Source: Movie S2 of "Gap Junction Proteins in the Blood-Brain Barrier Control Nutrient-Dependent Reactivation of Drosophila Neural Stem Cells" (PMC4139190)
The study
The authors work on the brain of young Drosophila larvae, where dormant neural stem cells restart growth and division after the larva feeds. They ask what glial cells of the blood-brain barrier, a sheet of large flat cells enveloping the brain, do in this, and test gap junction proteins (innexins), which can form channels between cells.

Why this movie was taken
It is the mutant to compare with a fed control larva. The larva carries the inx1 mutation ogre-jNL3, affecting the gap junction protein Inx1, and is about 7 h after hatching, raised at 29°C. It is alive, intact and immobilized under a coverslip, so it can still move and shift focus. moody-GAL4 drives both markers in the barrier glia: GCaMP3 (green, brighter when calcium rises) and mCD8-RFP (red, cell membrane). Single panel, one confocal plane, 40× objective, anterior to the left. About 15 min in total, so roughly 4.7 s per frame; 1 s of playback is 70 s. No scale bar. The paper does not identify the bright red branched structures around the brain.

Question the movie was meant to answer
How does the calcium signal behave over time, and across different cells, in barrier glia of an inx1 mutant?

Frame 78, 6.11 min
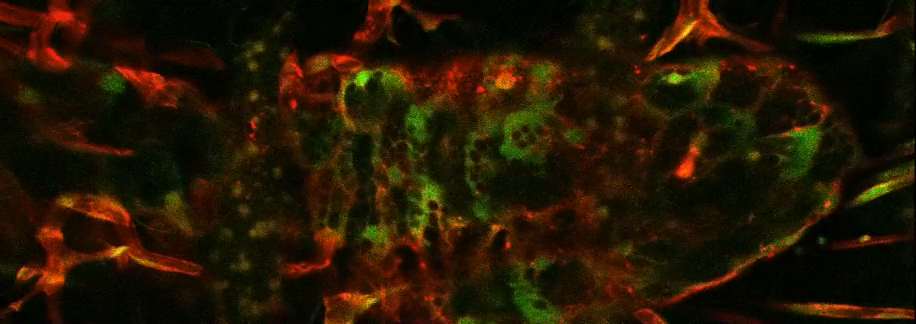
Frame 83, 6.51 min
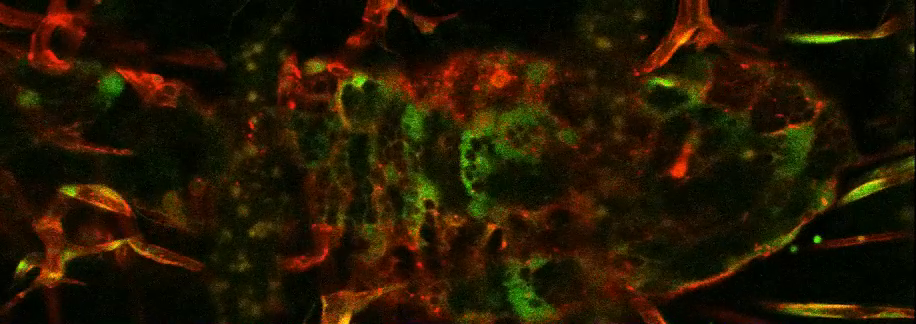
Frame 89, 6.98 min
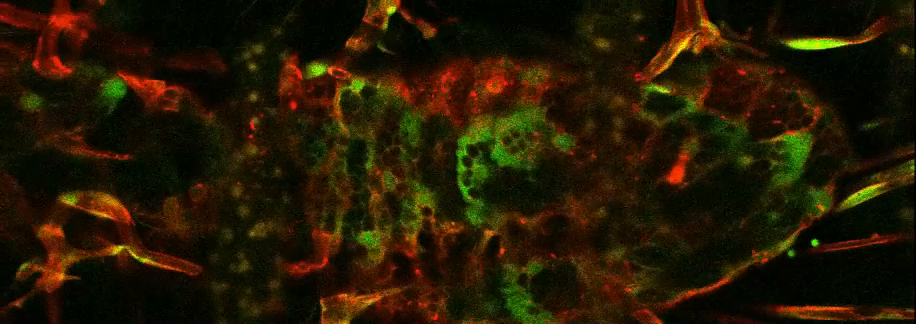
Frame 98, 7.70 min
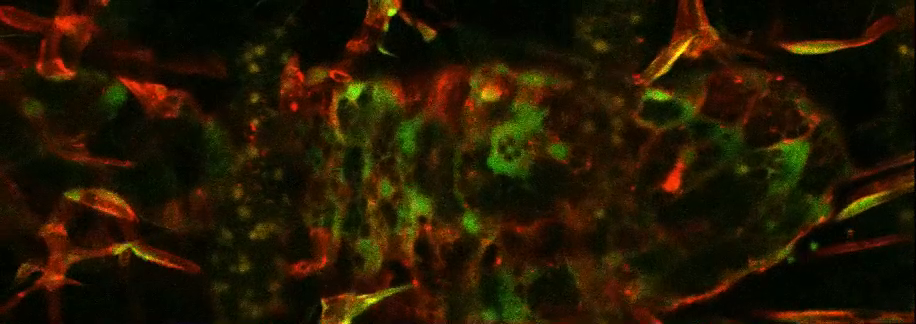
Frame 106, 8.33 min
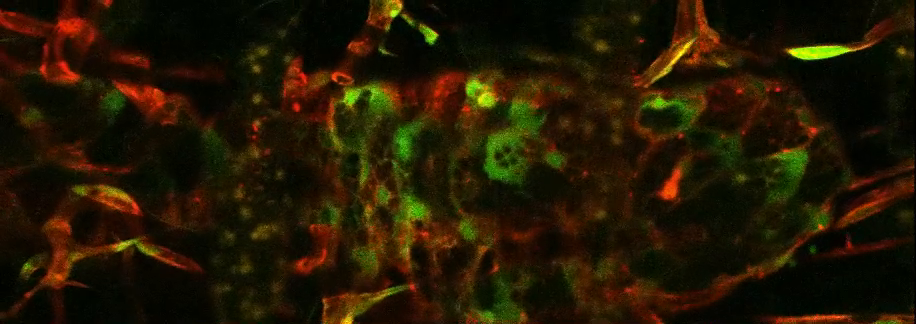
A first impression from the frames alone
Two touching glial territories rise almost together, but only one falls, leaving a sharp calcium step at their shared edge. Seen: the crescent gains GCaMP3 at 6.43-6.83 min and the cluster joins by 6.98 min. By 7.22 min the crescent is a thin dim rim, while the cluster stays bright right up to a straight, abrupt edge, and it still does at 8.33 min. Inference: the start may be shared (a common trigger or weak coupling), but neither calcium nor a calcium-lowering signal equalises across the border over the next minute or more. Established: open gap junctions tend to even out small messengers between neighbours. A shared start with a separate end is more specific than 'uncoordinated', because it suggests that triggering and termination need different coupling. A plane shift around 6.5-7.7 min is the main confound.

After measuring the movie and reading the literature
Neighbouring barrier cells end calcium pulses separately
In one fly larva lacking a gap junction protein, a brain-barrier glial territory flashes with calcium for about 40 seconds while its neighbour brightens about 17 seconds later and stays bright, much as the authors' own report of uncoordinated neighbouring cells would predict.

What is missing comes first. There is one mutant movie, one focal plane and one such event. Transfer between the cells, cell outlines and a second inx1 larva could not be examined, and a test of other neighbours in this movie came out partly against my first reading.

Glia around the larval brain normally raise and lower calcium in unison. In this inx1 mutant, the first reader saw two touching territories, a crescent and a patch with a rosette of holes, brighten almost together, after which only the crescent dimmed.

The border is real. Tracked through every frame, crescent GCaMP3 goes from 59 to 143 and falls to 44, while the rosette climbs from 66 to 98 and stays up. At 7.5-8.4 min the rosette is about twice as bright in green but only about 1.15 times in the membrane marker, and the edge steepens mostly in green. The specimen moves during this minute and crescent red rises 45%, so part of the amplitude may be plane change, but red returns to baseline rather than below it. The step is temporary: the crescent rises again from 8.5 min.

'Almost together' is loose. The rosette lags by about 17 s, 14-22 s depending on threshold and normalisation. In the fed control, 478 neighbour pairs lag by 0.6 s at the rise, 6.9 s at most, and 2.4 s at the fall. This pair's correlation is matched by about 19% of time shifts.

Independence of onset, however, is not shown. Over the whole mutant movie, neighbouring regions started within 20 s of each other in 49 of 220 chances, against about 20 expected, and the excess fades with distance and survives removal of the moving interval. Two regions on one cell could cause this, and with only the largest events 1 of 30 remains. Differing pulse lengths are common among distant pairs too. So a weak local link at onset remains possible; the reader's trigger-versus-termination idea is neither shown nor excluded.

The source paper states that mutant neighbours pulse without coordination (n = 11). Its Figure 5D'' plots this crescent: ROI D maps within a few pixels of my track, with the same pulse and second rise. It does not describe the rosette border. Figures 6 and S6 show other conditions. Failure of calcium to cross innexin-deficient borders is also reported in wing disc and follicle cells.

Seen: a lagged rise, separate endings and a temporary step at 1 of 1 border. Untested: cause and mechanism. The best reading is an instance of the paper's own result.

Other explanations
1. Linked onset (weak residual coupling or local common trigger) with separate ending, the reader's reading. For: neighbour co-onsets 22% vs 9% by chance, falling to 12% at 50-80 px and 6% at 80-150 px; persists without frames 78-112 (22% vs 11%). Among co-onsets, pulse width differed by >20 s in 22 of 41 in the mutant but 15 of 524 in the control. Against: two squares can lie on one territory, which creates co-onsets; at a >=60% rise threshold only 1 of 30 remains (3% vs 2%, few events); different widths are at least as common in distant pairs (122 of 170), so they are not special to neighbours; this pair's lag is 17 s and its correlation is not above chance. About 15%.
2. Motion or focus alone. For: shift at f82-84, crescent red +45%, 18 of 128 detected onsets fall in f81-90, the busiest bin. Against: green +146%, green/red still doubles then halves, red does not fall below baseline, the two territories move in opposite directions. About 5% as sole cause, probable as a partial contributor.
3. A body movement mechanically triggering several cells at f82. Same onset cluster for; no volumetric or force data. About 8%.
Bleed-through is not a full alternative: red/green slope 0.09 in the control, 0.18-0.25 in the crescent, so some plane change is likely.

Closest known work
PMC4139190 (source, opened): nearest. Same larva, same crescent pulse plotted, general claim of uncoordinated neighbours. Left over: the rosette's sustained rise and the temporary border step, plus a local excess of loosely timed onsets that is not resolved to cells.
PMC4980486 (opened): wing disc calcium waves stop at inx2 mutant clone borders or go only a few cells in; same principle, other tissue and innexin, and limited spread is a parallel to rival 1.
PMC5256874 (opened): Inx2-depleted follicle cells show a calcium rise without transfer to neighbours; other tissue.
PMC8601605, PMC5317010 (abstracts only): wing disc local spikes versus coupled waves.
Eight searches; none returned separate coupling needs for onset and ending in barrier glia.

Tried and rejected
Whole-region registration drifted about 10 px late in the movie; replaced by local tracking. First script failed on a missing module. Raw-green grid correlation between neighbours (0.62; 0.57 non-overlapping) largely fell to 0.20 after green/red normalisation, so most of it is shared motion or brightness. Bleed-through from a moving tracheal strand (1.03) discarded. My earlier claim that the two onsets are simply independent was dropped after a check.

